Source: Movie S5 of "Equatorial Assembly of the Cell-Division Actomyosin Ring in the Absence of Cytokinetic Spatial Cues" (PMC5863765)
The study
The authors remove the cell wall of Schizosaccharomyces pombe with enzymes to make rounded spheroplasts, and ask what determines where the actomyosin ring used for cell division is placed when known positioning cues (the anillin-related protein Mid1 and the tip-complex protein Tea1) are missing.

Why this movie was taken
It tests the effect of changed cell shape. A mid1-18 tea1Δ spheroplast is pressed between a coverslip and an agarose pad, so it is flattened along the viewing axis, and imaged at 36°C, which inactivates Mid1-18. Green is LifeAct-EGFP (actin filaments); red is mCherry-Atb2 (alpha-tubulin, used to show cell-cycle stage). Spinning-disk confocal; each frame is a maximum-intensity projection of slices 0.5 µm apart. Single panel. The printed clock runs from 0 to 20 min over 21 frames, so about 1 min per frame. Scale bar 5 µm.

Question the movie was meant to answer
In a flattened spheroplast without these cues, how does actin organise over time, and if a ring forms, where does it lie, in what orientation and with what shape?

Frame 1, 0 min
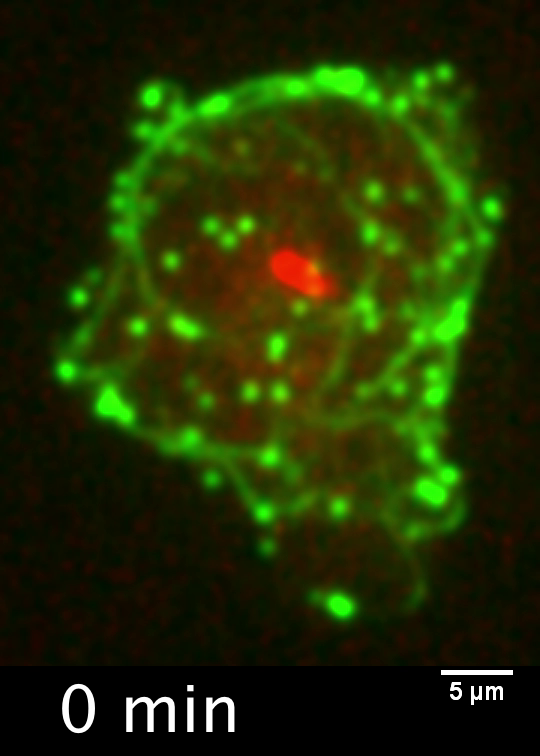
This is a single fission yeast cell stripped of its wall, so its plasma membrane and cortex no longer have a rod to conform to. In walled cells, Mid1 nodes at the cell middle recruit myosin II and the formin Cdc12 in early mitosis; filaments from the nodes are pulled together into a ring, which constricts after anaphase as septum is built behind it. Tea1 helps keep rings away from the tips. With Mid1-18 inactivated and Tea1 absent, the experiment asks whether actin filaments, myosin and crosslinkers can still form a ring, and whether the flattened cell's geometry decides where it settles.

The cell is in mitosis, probably before anaphase B: tubulin is gathered into one short, thick spindle of roughly 4–5 µm, with no interphase microtubule bundles evident. LifeAct marks many cortical puncta, most likely Arp2/3-dependent endocytic patches, along with thin cables and bundles. The strongest bundle already curves along one side of the cell margin, studded with bright clumps, while fainter strands cross the cell and line the irregular lobes opposite. Assembly therefore seems to be under way, but I cannot yet trace a single closed ring. The projection merges top and bottom cortex, and an edge-on margin looks brighter, so the depth of these filaments is uncertain.

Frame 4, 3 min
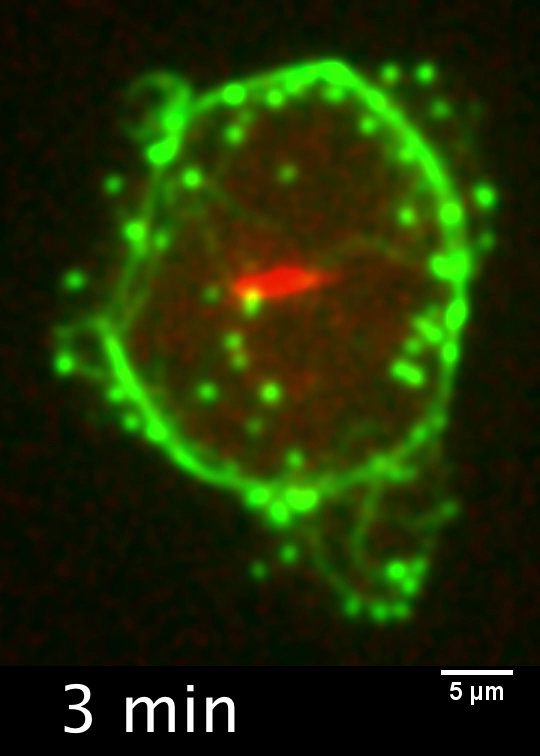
Within three minutes the scattered bundles have merged into a nearly complete ring running around the rim of the flattened cell, so filaments can gather without Mid1 or Tea1. Strands that crossed the cell face have largely gone, while the margin bundle has thickened. They were probably pulled sideways into it by myosin II and zipped together by crosslinkers, though disassembly and new formin-driven assembly could contribute. On one flank the ring is still only a few thin, loosely parallel strands.

Near the large lobe, a looped, tangled strand resolved into an arc spanning the lobe's neck, leaving fine cables and patches outside. The ring therefore does not follow every membrane contour, as expected of a bundle under tension. A rim path may also spare stiff filaments the sharp bends of crossing the flattened edges.

The spindle turned, then lengthened to about 7 µm with tapered ends, perhaps beginning anaphase B, though less tilt could contribute. It appears to lie roughly in the ring's plane rather than perpendicular, as in walled cells.

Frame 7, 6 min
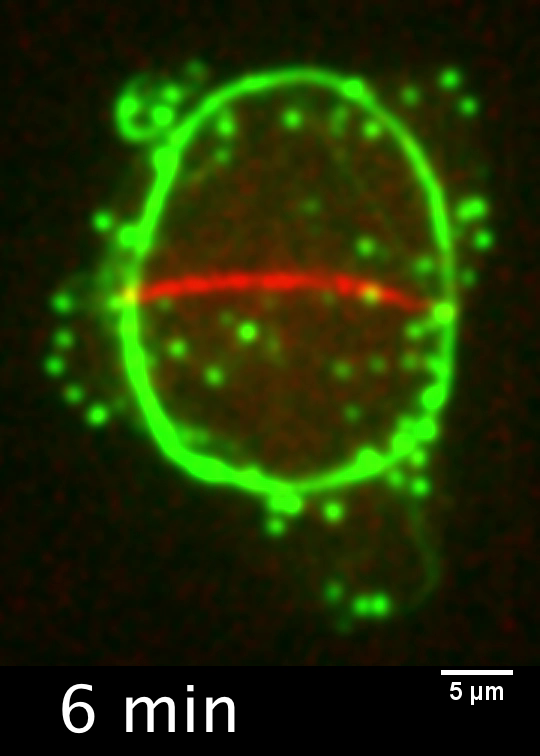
The cell is now clearly in anaphase B. The spindle stretches from about 7 to 20 µm at a fairly steady 4–5 µm/min, too long to be a change in tilt, and thins as it grows. In fission yeast this comes from kinesins sliding antiparallel microtubules apart at the midzone while their plus ends grow. The rate is several times the roughly 1.1–1.2 µm/min ceiling seen in walled cells with excess kinesin-6 Klp9; spindle speed rises with cell size there (PMC6391065), so this large cell and 36°C may both contribute. The spindle finally bows as its ends reach the rim on both sides, probably because the cell margin is compressing it.

The ring has meanwhile closed into a smooth, thicker oval. The loose flank strands have joined it, and a bundle that briefly crossed the cell face from the ring has nearly gone, probably drawn in or disassembled. Corners have straightened and the ring cuts across a side bulge, leaving patches outside. That fits tension-driven compaction, with only slight shrinkage and no sure constriction.

The spindle therefore spans the ring instead of passing through it, so ring orientation seems to follow the flattened shape rather than the spindle axis.

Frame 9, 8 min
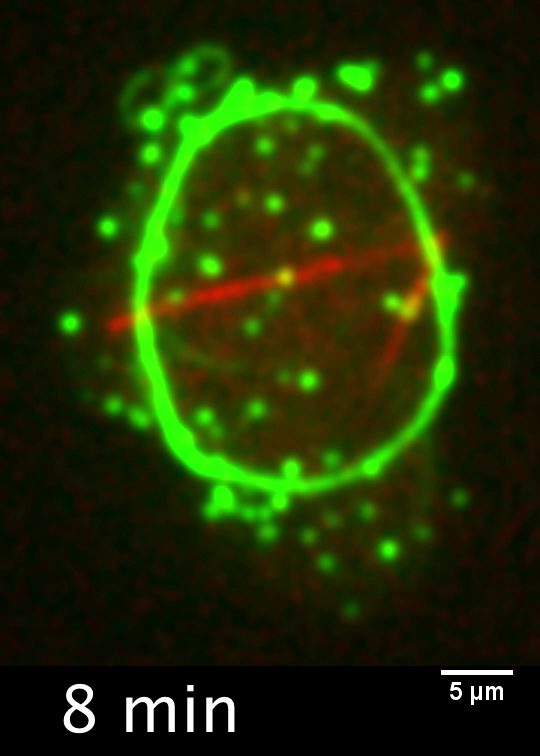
The spindle keeps lengthening after running out of room, and it now buckles. At 7 min one end has folded sharply beside the ring, with a straight shaft of about 20 µm and a thinner limb of about 9 µm. By 8 min the shaft spans about 24 µm and the limb, probably the same spindle bent back, runs about 11 µm inward. If they are one spindle, it has gained 6–7 µm/min, so midzone sliding probably continues at least as fast as before, though the limb could instead be astral microtubules. The opposite end now projects about 2 µm beyond the ring, so it must pass over or under it, and the cell margin rather than the ring is the likely barrier.

The ring remains closed and probably begins to constrict. Its long axis shortens from about 29 to 26.5 µm, by a similar amount in each minute, while its width falls by only about 1 µm. One end moves inward, leaving patches outside, and thickens locally. Myosin-driven shortening is likely, but sliding along the membrane could also move that arc.

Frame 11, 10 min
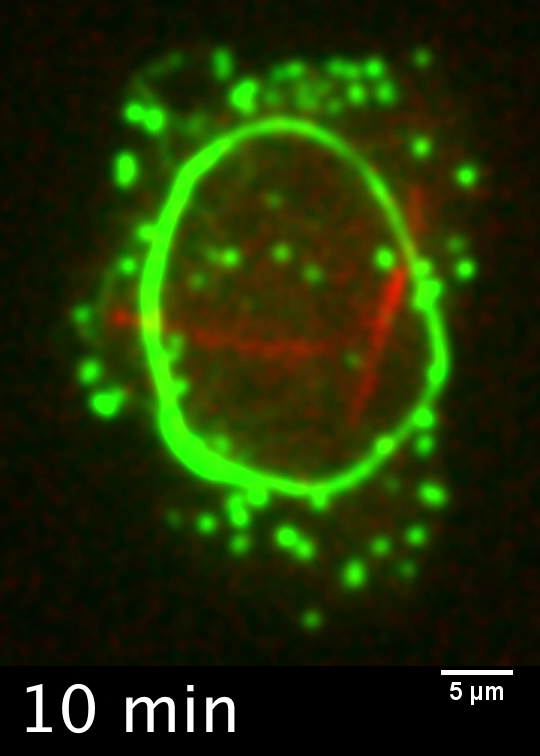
The ring is now constricting more convincingly: over two minutes it shortens from about 26.5 to 25.5 µm and narrows by about 1 µm, a perimeter loss of very roughly 2 µm/min. Its smoother upper arc retreats most, leaving a band of endocytic patches and fine cables outside, while the opposite end hardly moves. Myosin II probably shortens the bundle as filaments turn over. However, cortex remains beyond the ring and the cell outline keeps its size, so I cannot tell from this view whether the membrane is furrowing inward or the ring is sliding from the rim onto one flat face. In other fission yeast spheroplasts rings slide along the membrane as they contract (PMC5077295), which makes sliding the likelier reading.

The spindle comes apart at its fold. At 9 min the fading shaft still curves into the limb, but by 10 min it ends freely, short of it. The limb meanwhile lengthens to about 14 and then 17 µm, with a bright central stretch, dimmer arms and one end reaching beyond the ring line. The buckled spindle has therefore probably broken, a known end for compressed fission yeast spindles (PMC4290452), and the bright stretch may carry part of its microtubule overlap. Late-anaphase disassembly may also have begun, and the limb could still be a separate microtubule bundle.

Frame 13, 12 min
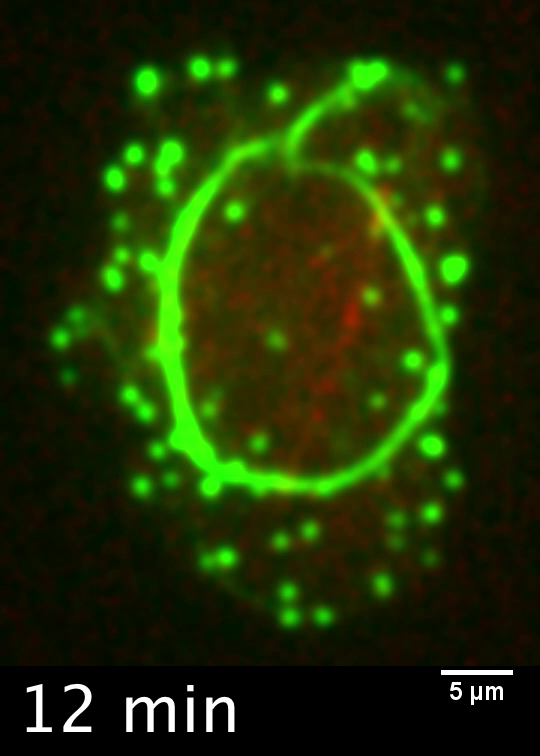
The ring keeps narrowing slowly (about 21 to 20 µm across), but it then loses its integrity on the side that was retreating fastest. At 11 min that arc is still thick and closed, with a faint strand splaying inward from one shoulder. By 12 min a bundle about 8 µm long branches outward to a clump near the cell margin, and only a thin strand bridges this part of the ring. Much of the arc has probably peeled away and sprung or slid outward, as a tense bundle might if crosslinks or membrane anchors gave way. Without a wall or septum behind it, little may hold the ring in place. Rapid assembly of a new cable is possible, but would not itself explain the thinned arc.

The tubulin limb extends to about 20 µm and straightens at 11 min while the old shaft fades almost completely. By 12 min the limb keeps its length but dims by about a third and turns patchy, and diffuse tubulin does not fall. That points to microtubules being lost from the bundle as anaphase ends, rather than to bleaching.

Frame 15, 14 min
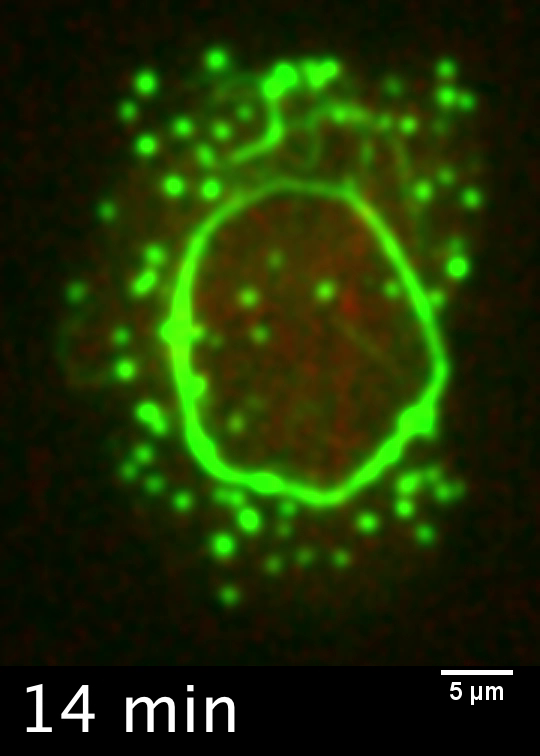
The ring survives its break: it repairs within a minute, then sheds material again. At 13 min a thick arc with bright clumps at its shoulders spans the weakened side, while the outward bundle has shrunk to a fine loop. By 14 min that arc is thin again, further inward, and a kinked bundle about 6 µm long lies outside it among fine cables. The 12-min event was therefore partial peeling, not collapse. Probably the ring cannot lose actin as fast as it shortens, so slack or poorly anchored bundles detach while the remaining filaments carry tension. Contracting rings in fission yeast spheroplasts do expel actomyosin bundles, mostly where the ring is sharply curved (PMC5077295). Here the opposite end bends about as much (a radius near 8 µm at both) without peeling, so curvature alone does not explain the weak side; new cable assembly nearby is also possible.

Constriction continues slowly: the ring narrows from about 20 to 19 µm. Clumps grow on its flanks, perhaps through uneven myosin pulling. Patches still ring its outside, leaving furrowing versus sliding unresolved.

A thin, faint tubulin line about 19 µm long remains along the limb's path, so disassembly is well advanced but not finished; interphase bundles are not evident.

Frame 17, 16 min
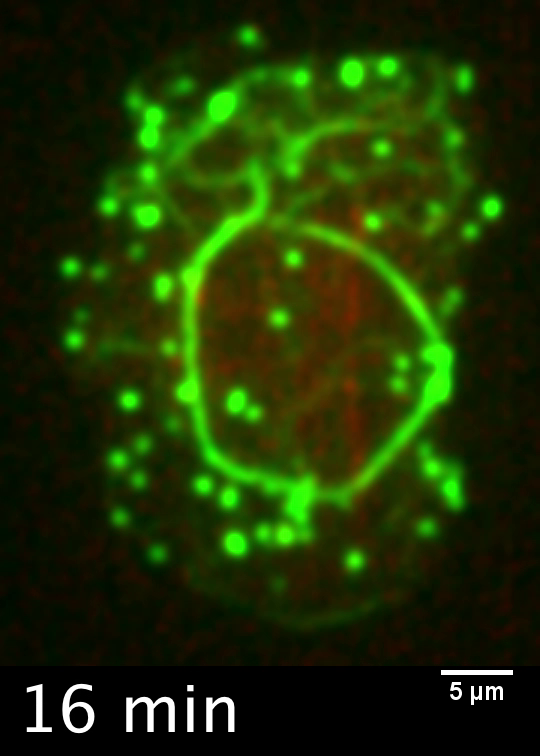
The ring keeps constricting while throwing off actin, and the shedding now looks like a repeated part of its shortening rather than a single failure. At 15 min a thick bundle leaves the ring at a bright shoulder clump and loops outward into a hairpin, leaving only a faint strand, possibly with a gap. By 16 min the strand has thickened, but the shoulder still ends in an outward hook and the junction is weak. Curved bundles fill the cortex outside, more than before, probably shed material being rearranged, perhaps with newly assembled cables.

The ring shortens from about 22 to 19.5 µm and narrows from 19 to 18 µm, becoming rounder; its flanks also thin, so it is probably losing actin overall. A second clump protrudes outward at the opposite end, perhaps another shedding site.

A faint cable arcs about 9 µm beyond that end, probably along the cell margin. Much cortex therefore remains outside the ring, which fits sliding, though a furrow could look similar in projection. The thin tubulin line still crosses the ring at 16 min, faint but about 19 µm long.

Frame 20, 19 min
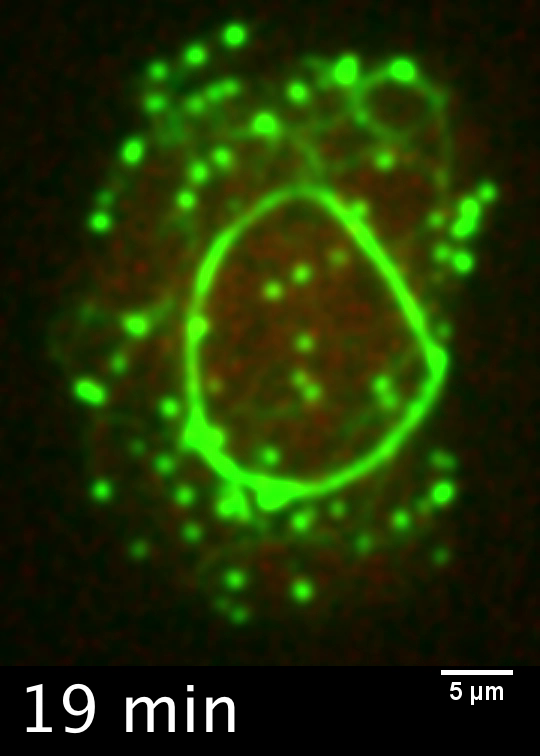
The ring breaks open again and repairs within about two minutes, so it can survive losing continuity, but the break costs it progress. At 17 min the weak bridge is no longer visible. One arm bends outward to a bright actin clump, and the opposing arm ends about 4 µm short of it, as expected if a tense, poorly anchored bundle gave way. By 18 min a faint strand spans the arms while hooks and bundles splay outside. By 19 min it is a smooth, thicker arch. Myosin probably captured and aligned overlapping filaments, perhaps with formin-built additions.

The closed ring is about 21.5 µm long, against 19.5 µm at 16 min, and still about 18 µm wide. The earlier shortening was therefore partly lost, and net constriction has stalled. LifeAct along the flanks has also recovered, so their thinning at 16 min was not bleaching; the ring has probably regained actin, though a focus change could contribute.

Outside bundles have thinned to fine cables and a small loop, so most shed actin probably disassembled or rejoined. Clumps enlarge around the opposite end, perhaps the next shedding sites. The thin tubulin line fades over these minutes and cannot be traced by 19 min, so spindle disassembly is now essentially complete.

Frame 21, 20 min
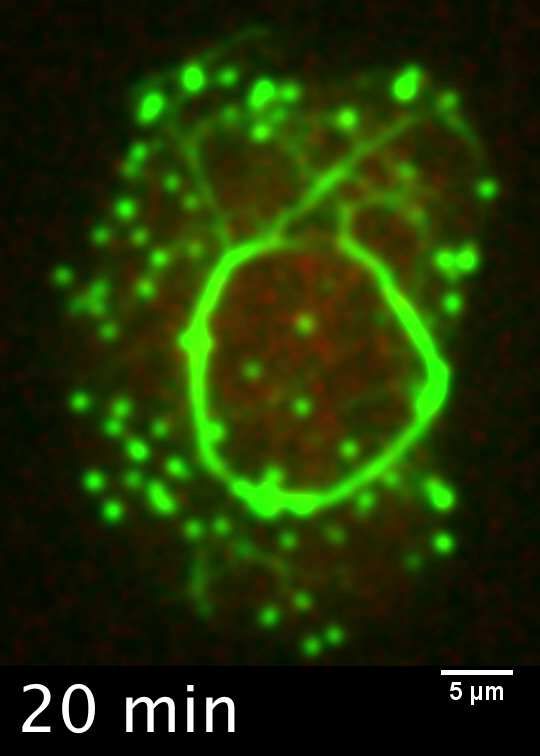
The ring sheds actin again on the same weak side, and it gets smaller by losing that arch rather than by contracting. The arch rebuilt by 19 min has come apart. A straight bundle about 16 µm long, fainter toward its tip, now runs from one shoulder toward the cell margin, the opposing arm ends in an outward hook, and only a very faint strand spans the 4–5 µm between them. The bundle's brightest stretch lies near the old apex, so the arch probably let go at the far shoulder and swung outward; its straightness suggests it is still under tension.

The remaining outline is about 18 µm long, down from 21.5 µm, and about 17 µm wide. Its flanks and opposite end have not moved in, so the change is a step inward to a shorter path, and the break leaves it unclear whether smooth constriction will resume.

The opposite end has kept its clumps but not peeled, which weakens my guess that it would shed next. Tubulin remains diffuse.

Over 20 minutes, then, a ring assembled without Mid1 or Tea1 around the flattened cell's broad outline, roughly in the plane of flattening. It then shrank irregularly and lopsidedly: since 6 min one end has retreated about 11 µm and one flank about 5 µm, while the other end and flank moved about 1 µm or less. The cell outline kept its size, and division was not completed.

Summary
In walled fission yeast, Mid1 nodes recruit myosin II and the formin Cdc12 to the cell middle, and the filaments they gather become the ring. Here, with Mid1-18 inactivated and Tea1 absent, the cell still builds one. At 0 min it is in mitosis, with a short spindle, cortical patches and scattered bundles. By 3 min the bundles have merged along the rim, and by 6 min they form a closed oval of about 29 × 22 µm. Myosin pulling and crosslinking probably drive this, though neither is labelled.

The spindle lengthens to about 20 µm by 6 min, buckles at 7–8 min, comes apart at its fold by 10 min and then thins, leaving a faint line until about 18 min. The ring shortens from about 7–8 min, leaving patches outside. One end and one flank retreat (by about 11 and 5 µm) while the opposite end and flank hardly move. From 12 min the retreating arc repeatedly peels, thins or opens and is rebuilt (12–13, 14–16, 17–19 min), opening again at 20 min. By then the ring outline is about 18 × 17 µm and encloses half its 6-min area, while the cell outline is unchanged and division is incomplete.

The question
Scattered actin gathers into one ring that follows the flattened cell's broad outline, roughly parallel to coverslip and pad. The 3 and 6 min frames show this best. The ring is a smooth oval that cuts across bulges and lobes, and the spindle lies roughly within its plane instead of crossing it. Geometry can therefore plausibly guide the ring without Mid1 or Tea1, perhaps because tense, stiff filaments settle where bending is least.

The movie answers clearly for assembly and outline, but only partly for position: the projection hides depth, so exact equatorial placement, and sliding versus furrowing later (8–20 min), remain unresolved. A rounded mid1-18 tea1Δ spheroplast in a companion movie (DMSO, Movie S4) also builds one large ring, but tilted to the view. That fits flattening setting the orientation here, although single cells cannot prove that shape is the cause.

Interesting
1. One arc repeatedly sheds bundles and re-forms (12–20 min), while the opposite end keeps its clumps. Contracting rings in spheroplasts expel bundles, mainly at sharply curved regions (PMC5077295), but here the opposite end was about as curved when shedding began (12–14 min) and did not peel. Weak membrane anchoring or uneven myosin on one side is a guess. Tagged myosin (Rlc1) and Cdc15, with laser cutting of different arcs, would test it.

2. The ring shrinks while much cortex and many patches remain outside and the cell outline is unchanged (8–20 min). It is probably sliding onto one face instead of furrowing, as rings do in other spheroplasts (PMC5077295) and as the rounded companion cell suggests; I am moderately confident. A membrane marker with full z-stacks, or a side view, would decide, and a Bgs4 reporter would show whether septum synthesis follows the ring.

3. The spindle elongates at 4–5 µm/min, several times faster than in walled cells (PMC6391065), appears to keep going after it bends (6–8 min), and then comes apart at the fold (9–10 min). A ring in the spindle's plane might also fail to separate the nuclei. The buckling and separation at the fold are fairly certain, but the side limb's identity is not. Spindle-pole, Ase1 and histone markers would resolve the limb and the nuclei's fate.

